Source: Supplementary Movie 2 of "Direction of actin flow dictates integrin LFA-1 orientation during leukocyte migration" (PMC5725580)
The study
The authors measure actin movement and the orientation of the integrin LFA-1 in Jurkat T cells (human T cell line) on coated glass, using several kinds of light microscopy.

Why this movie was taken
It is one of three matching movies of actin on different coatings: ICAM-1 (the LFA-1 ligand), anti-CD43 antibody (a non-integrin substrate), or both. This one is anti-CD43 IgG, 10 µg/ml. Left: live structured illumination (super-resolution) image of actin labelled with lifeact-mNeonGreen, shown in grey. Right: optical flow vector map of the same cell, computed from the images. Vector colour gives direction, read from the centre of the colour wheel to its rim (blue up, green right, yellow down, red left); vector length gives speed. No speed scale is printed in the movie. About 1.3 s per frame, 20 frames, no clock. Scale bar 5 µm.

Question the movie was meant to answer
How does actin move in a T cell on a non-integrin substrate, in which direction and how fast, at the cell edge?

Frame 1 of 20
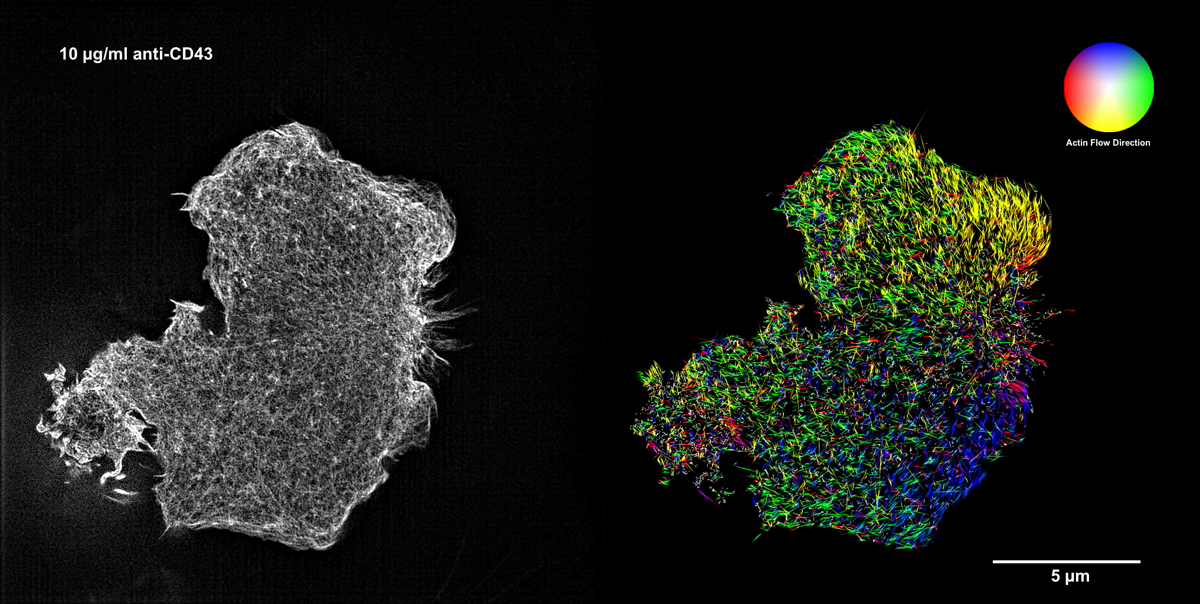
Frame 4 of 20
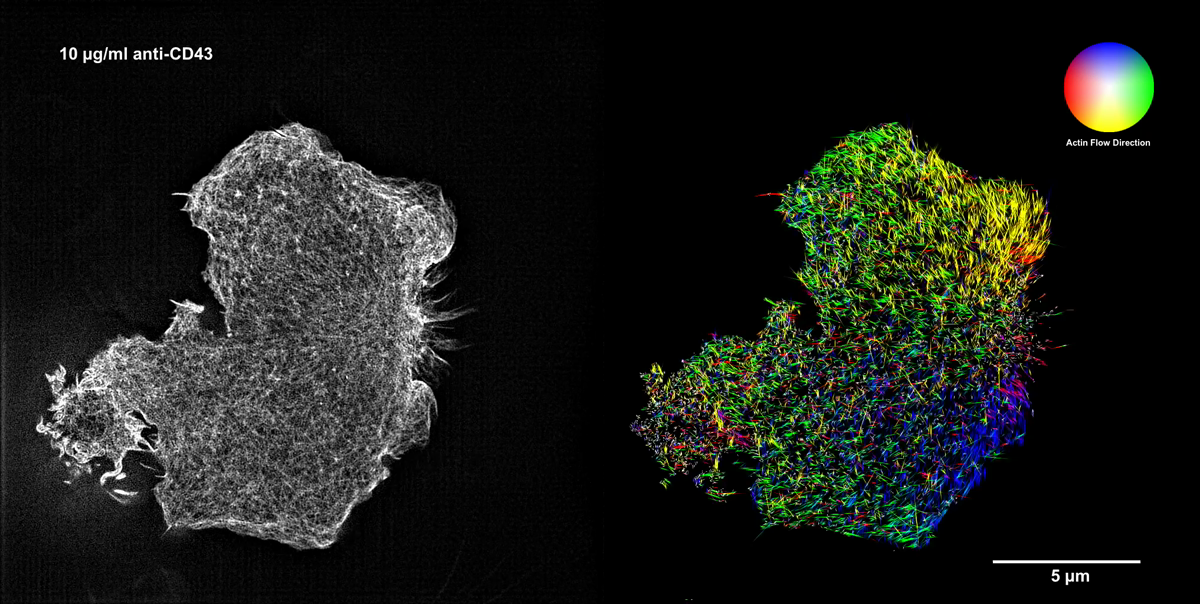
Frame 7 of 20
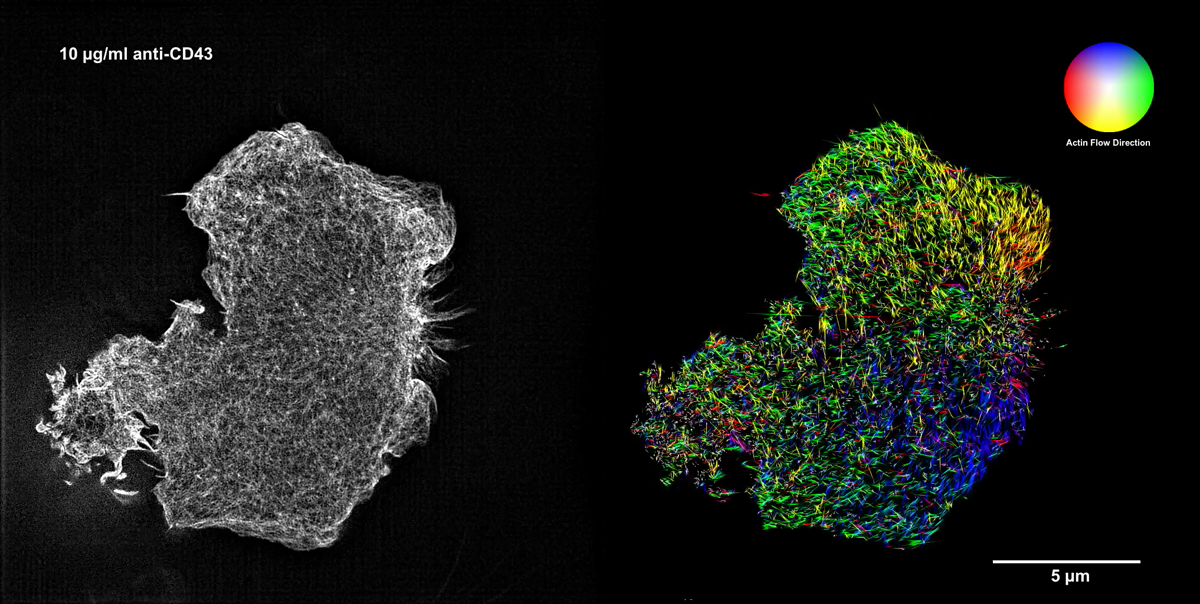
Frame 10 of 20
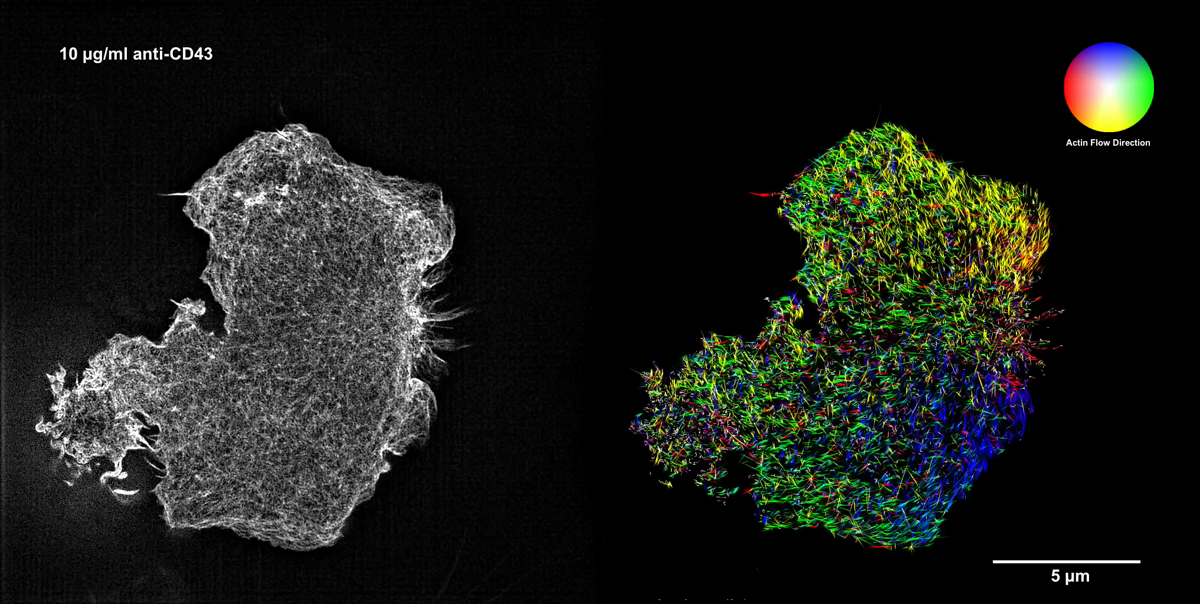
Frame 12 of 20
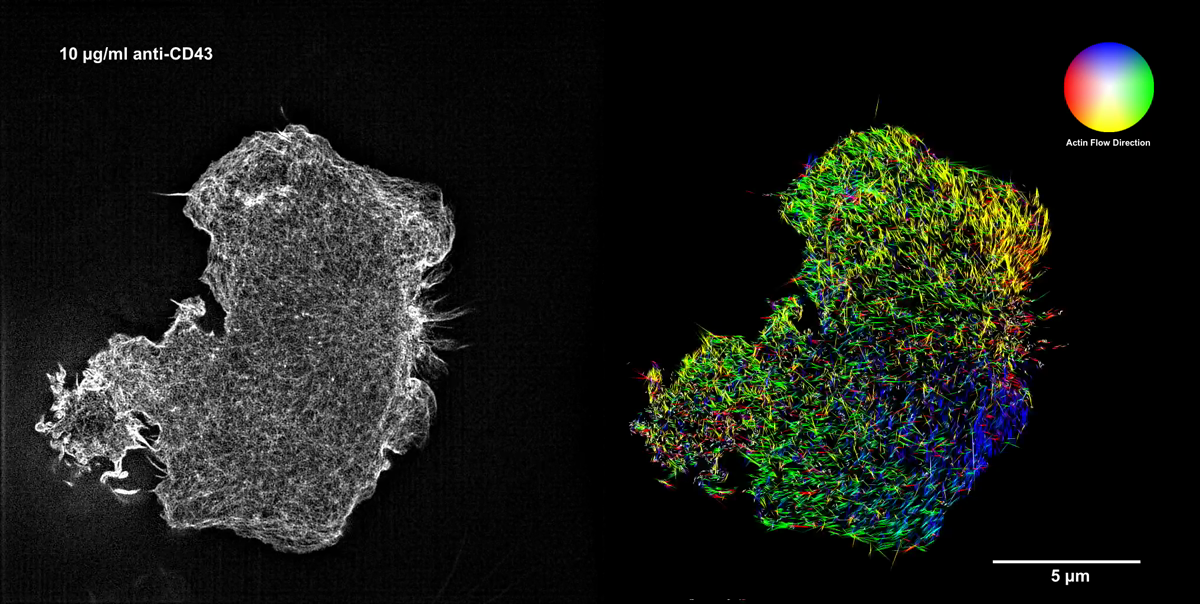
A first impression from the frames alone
The actin flow sink sits beside one edge, so actin approaches that margin instead of leaving it. Seen: the two lobe streams run toward each other along or obliquely to the margin, and the central mesh is biased away from the concave side toward the spiked side. Their short-vector meeting zone lies at the spike base throughout, and the outline barely moves. Established: retrograde flow in spread T cells usually converges inward, away from the edge. Inference: the spiked margin may act as the rear of a weakly polarised cell, with the spikes as retraction fibres. Alternatively, lateral flow may sweep bundles together there and so gather the spikes. CD43 is known to enrich in the uropod, which makes the rear reading worth testing on this coating.

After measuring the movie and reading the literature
Actin streams converge just inside one edge
In one T cell of the three filmed (the only one on anti-CD43 alone), actin flows inward from nearly every edge but the streams meet beside a spiked notch on one side instead of near the middle; whether that side is the cell's rear is untested.

A spread T cell makes actin at its edge and pulls it inward, so the streams normally meet near the middle. In one of three filmed cells, the only one on anti-CD43 alone, they do not. Long imaging, myosin or CD43 labels and drug tests are missing, so the cause stays open.

I measured motion from the grey SIM images, ignoring the authors' colour map. The mesh runs rightward across the cell at 5-8 nm/s, the two right lobes stream toward each other at 13-27 nm/s, and all meet beside the spiked notch. The meeting point is 3.6 µm from the body centroid, 0.59 of the cell's equivalent radius; a second estimator puts it further out, 4.6 µm. It persists in both halves of the movie and in six short blocks. The method recovers an imposed sink, reads zero on a static cell, and drift is too small to matter. In the ICAM-1 and mixed cells the offset is only about 0.15 of the radius. One cell per coating says nothing about CD43 itself.

The first reader's wording needs narrowing. The outermost micrometre of the spiked margin and the spikes still creep inward at 1-3 nm/s. Inward flow is not reversed there; it is just very unequal across the cell.

Is this margin a rear? Some evidence leans that way. Spikes hold position and their tips creep in, like retraction fibres. The lower right lobe retracts at about 3 nm/s while the bottom advances at about 5 and the concave left at 1-2. A passive sheet with this outline and normal inward edge flow puts the sink near the centroid, so shape in that simple model is not enough. Against it, the centroid barely moves, retraction of the spiked edge itself depends on threshold, and the top is nearly still. Tangential lobe flow colliding at the notch, without any rear, remains possible. Flat brightness at the sink suggests actin loss, but bleaching is not excluded.

The paper calls flow retrograde and centripetal and measures leading-edge regions. Fig. 3a shows this cell without describing the off-centre sink, mirrored left-right with an unmirrored colour key. Edge flow here, 23 nm/s at the 97th percentile, is well below the 71 nm/s reported.

The nearest opened work maps polarity-linked actin flow in keratocytes, with related models. This is one T cell example of a known kind; counting sink positions in many cells would decide.

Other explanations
1) Lobe collision without a rear, about 25%. Two lobes each send actin along the margin and the streams meet at the notch. For: fastest flow is in the lobes and two divergence minima flank the notch; lobe flow is partly tangential, which my normal-inflow model leaves out. Against: mesh far from the lobes (x<260, 90 windows) points to the same place, (409,333), and the simple geometric models miss the sink. A mechanically coupled sheet could still do it.

2) Spreading or chance asymmetry in an unpolarised cell, about 10%. For: near-zero displacement, slow bottom and left expansion, and the other two cells are centred.

3) Spikes gathered by lateral flow, under 5%. Against: spikes keep their positions for 20 frames.

4) Drift or fixed-pattern artefact, under 2%. Against: controls in checks.

A CD43-specific uropod is untested: no CD43 channel.

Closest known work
Nearest opened: PMC3086868, keratocyte actin flow maps and model. Same: centripetal flow whose asymmetry follows polarity and adhesion, fastest at the myosin-rich rear. Differs: crawling fish cells. What is left as new: one nearly stationary T cell on a non-integrin coating with the sink beside a spiked notch.

PMC5705165 (opened): model in which centripetal flow and myosin shift off-centre and define the rear; theory only.
PMC2912367 (opened): Jurkat synapses, flow slows toward the synapse centre; same cell type, centred radial flow in the passages read.
PMC5778112 (opened): integrins slow centripetal T cell flow; no off-centre sink in the passages read.
PMC7049817 (opened): T cell contact symmetry breaks with loss of WASP and tension; no displaced-sink flow map in the passages read.
PMC5863766 (opened): rear-driven symmetry breaking in Dictyostelium.

Not opened: PMC2707003 (NK cells on LFA-1 ligand spread asymmetrically and migrate), PMC3619129 (ERM and uropod), PMC4598863. Yam et al. 2007 (keratocyte symmetry breaking) is recalled from memory only and could not be found or opened.

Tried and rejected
Drift, fixed pattern or colour-key misreading as cause: rejected.
Outline geometry with normal inward edge flow, uniform or with measured speeds: sink predicted at x=274-283, observed 402. Making the spiked margin passive (x=292) or the right lobes strong (x=254) also failed. These are simple no-contraction models with approximate edge speeds.
Spikes gathered by lateral flow: not supported.
Edge sink in the ICAM-1 and mixed cells: not found.
Not used: left-lower edge speed (0.2 to 9 nm/s depending on threshold); tip series rows 338-355, which jumped.

